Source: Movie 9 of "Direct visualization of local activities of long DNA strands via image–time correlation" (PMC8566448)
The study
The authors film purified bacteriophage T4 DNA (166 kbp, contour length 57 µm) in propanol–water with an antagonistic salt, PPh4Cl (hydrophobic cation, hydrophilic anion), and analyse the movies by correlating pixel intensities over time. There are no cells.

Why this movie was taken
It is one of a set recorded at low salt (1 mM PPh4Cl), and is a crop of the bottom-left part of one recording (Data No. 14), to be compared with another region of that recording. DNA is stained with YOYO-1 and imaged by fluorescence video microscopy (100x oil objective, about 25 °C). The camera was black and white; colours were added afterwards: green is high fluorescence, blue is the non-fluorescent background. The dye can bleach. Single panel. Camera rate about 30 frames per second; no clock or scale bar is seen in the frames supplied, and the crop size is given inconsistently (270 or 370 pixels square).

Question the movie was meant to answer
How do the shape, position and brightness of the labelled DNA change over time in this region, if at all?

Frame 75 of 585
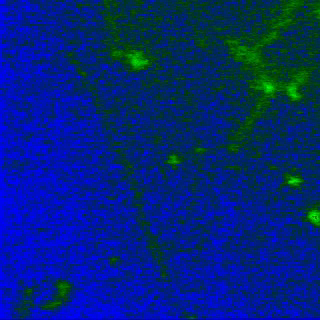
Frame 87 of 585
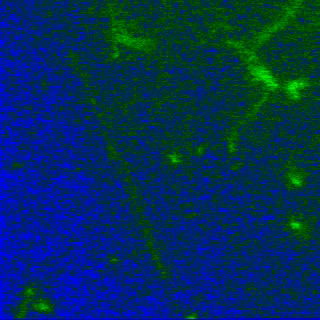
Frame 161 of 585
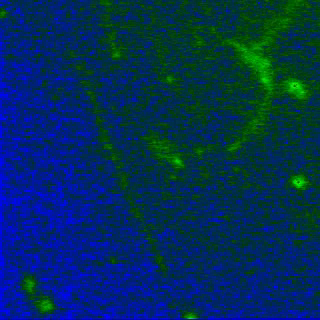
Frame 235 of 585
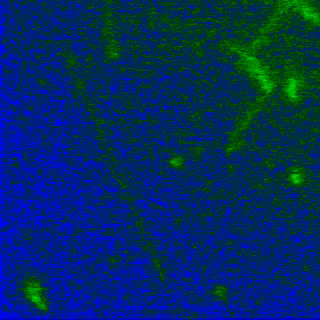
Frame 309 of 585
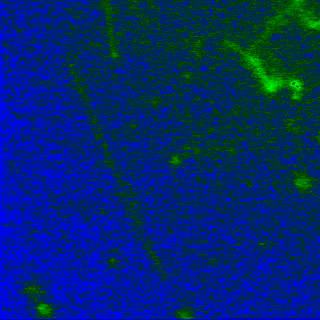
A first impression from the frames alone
A three-armed node whose geometry seems to depend on which arms are loaded. Seen: the junction has three arms, not two: the upper strand, the middle segment, and a short arm ending at a tip that keeps its place. The notes describe only a zigzag. In early frames (34, 51) the path from short-arm tip through the junction to the lower bend is bent toward the upper strand. By frame 434, when the upper strand has shortened to a stub, the same path looks nearly straight, although by 447 the masses have reshaped. Known: linear T4 DNA cannot branch, so a node needs a fold-back, two crossing molecules, an entanglement or an adhesive contact. Inference: the upper strand may have pulled the middle strand sideways, making the node a force-bearing contact between chains and a natural in-movie force gauge. It would also change the 'slack between anchors' reading, because the bright patch could be DNA passing through or collecting at a contact.

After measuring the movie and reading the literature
A three-armed DNA junction: no load-dependent step found
Three stretches of DNA meet at one point in this recording, but in the two moments when an arm let go (one each) the point did not shift as a pulled junction should, so it probably sits at a spot stuck to the glass, which was not tested directly.

T4 DNA is linear, so three strands meeting at a point need a second chain, a fold-back or a shared sticking site. The first reader proposed that the upper strand pulls the middle strand sideways here, making the node a force gauge that should relax when that strand lets go.

The node is real: a short arm, an upper strand and a middle segment meet near (251,52)-(254,58). Movie 8, another crop of the same recording, shows it as well.

The recording supplies one release of each long arm: the lower near frame 278 and the upper near frame 430. The predicted step was found in 0 of 1 of each. If the node relaxed to the straight tip-to-bend line, the short arm should turn about 13 degrees and its node end move about 7 pixels. Between frames 360-428 and 436-510 the arm changes by -1.4±1.1 degrees and its node end by -0.9±0.55 pixel, both opposite to the prediction. The fit recovers an injected 3-degree turn, and Movie 8 agrees. Frame 434 does look straighter, but its angle is within or at the edge of the loaded range and lasts only a few frames.

The node looks like a fixed site. Sideways motion is 1-2 pixels at the tip, node and bend and about 6 in the middle segment, though readings right beside the node are noisier. The released strand recoils to a coil that stays at the node.

Some measurements do not fit neatly. Over the whole post-release period the middle segment lies 4-5 pixels further from the upper strand, as the first reader might expect; but it does not step at the release and is mostly a change after frame 510. After frame 520 the node region loses about 7k units of signal while the middle gains about 8k, and an exchange between short arm and middle occurs at 210-276. DNA passing through the node is therefore not excluded; nor is a coil swinging across my masks. Per-frame arm angles after release fall by about 5 degrees, probably because the coil lies on the arm.

I read this one node as DNA held at or next to a surface site (about 70%). Glass attachment is inferred, in line with the authors' suggestion for another movie. One dye cannot say whether two chains touch there.

Fig. 16 prints the object without discussing it; I did not open Fig. 17, which plots the correlation curve of this region. DNA sticking at several points is ordinary. The result is negative: in this recording the node did not act as a force gauge.

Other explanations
(1) Movable contact that is displaced by the upper strand's pull (first reader), about 8%. For: three arms; path bent toward the upper strand; late shift of the middle segment. Against: 0 of 1 step in node or arm at the upper release, and the bend persists. A stiff contact moving less than 1 px would escape the test.
(2) Chain-to-chain contact that is also held at a surface site, about 15%, with or without slippage. For: linear DNA needs a second chain or fold-back for three arms; late complementary signal change. Against: two chains stuck at nearby sites look the same; one dye.
(3) Fold-back with a doubled short arm: low, not excluded, not exclusive of the others. Peak x width is about 116 (short) against 120 (upper) at 290-420, no two-fold difference, but uncalibrated.
(4) Overlap in projection, about 5%. For: the upper strand meets the short arm a few pixels before its inner end. Against: it recoils to and stays at the junction.
(5) Artefact, about 2%: no repeated frames, small drift.

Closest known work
PMC8566448 (source; opened, read in passages): nearest. Same object printed; suggests glass-attached junction points for a strand in Movie 7 and entanglement in Movie 8. What is left as new is only the fit of this one node through two releases, with a negative result.
PMC12326010 (opened, passages only): DNA braids made on purpose between two lambda DNAs with quadruple-trap optical tweezers and direct force readout; similar in having a two-chain contact, different in being made, calibrated and free of glass.
PMC6881171 (not opened, abstract opening only): cohesin bridges between DNAs, some slide; protein-made.
PMC4434140, PMC4726065 (not opened, abstract openings only): DNA stretched on treated slides. That long DNA sticks to glass at several points is established knowledge here, not tested in a paper I opened. Searches covered open papers only.

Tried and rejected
Ridge fits on 6-frame means: fail often after release (11 of 25 windows fitted) because the coil sits on the arm; replaced by low-percentile images. Centroid deflection from the tip-bend chord: dominated by that coil after release. Transverse peak of -8 px near the node after release: position matches the coil. Arm-brightness ratio: uncalibrated, weak. Signal budgets: cannot decide slippage; lower-strand mask too narrow. My earlier wording that DNA does not run through the node is withdrawn.

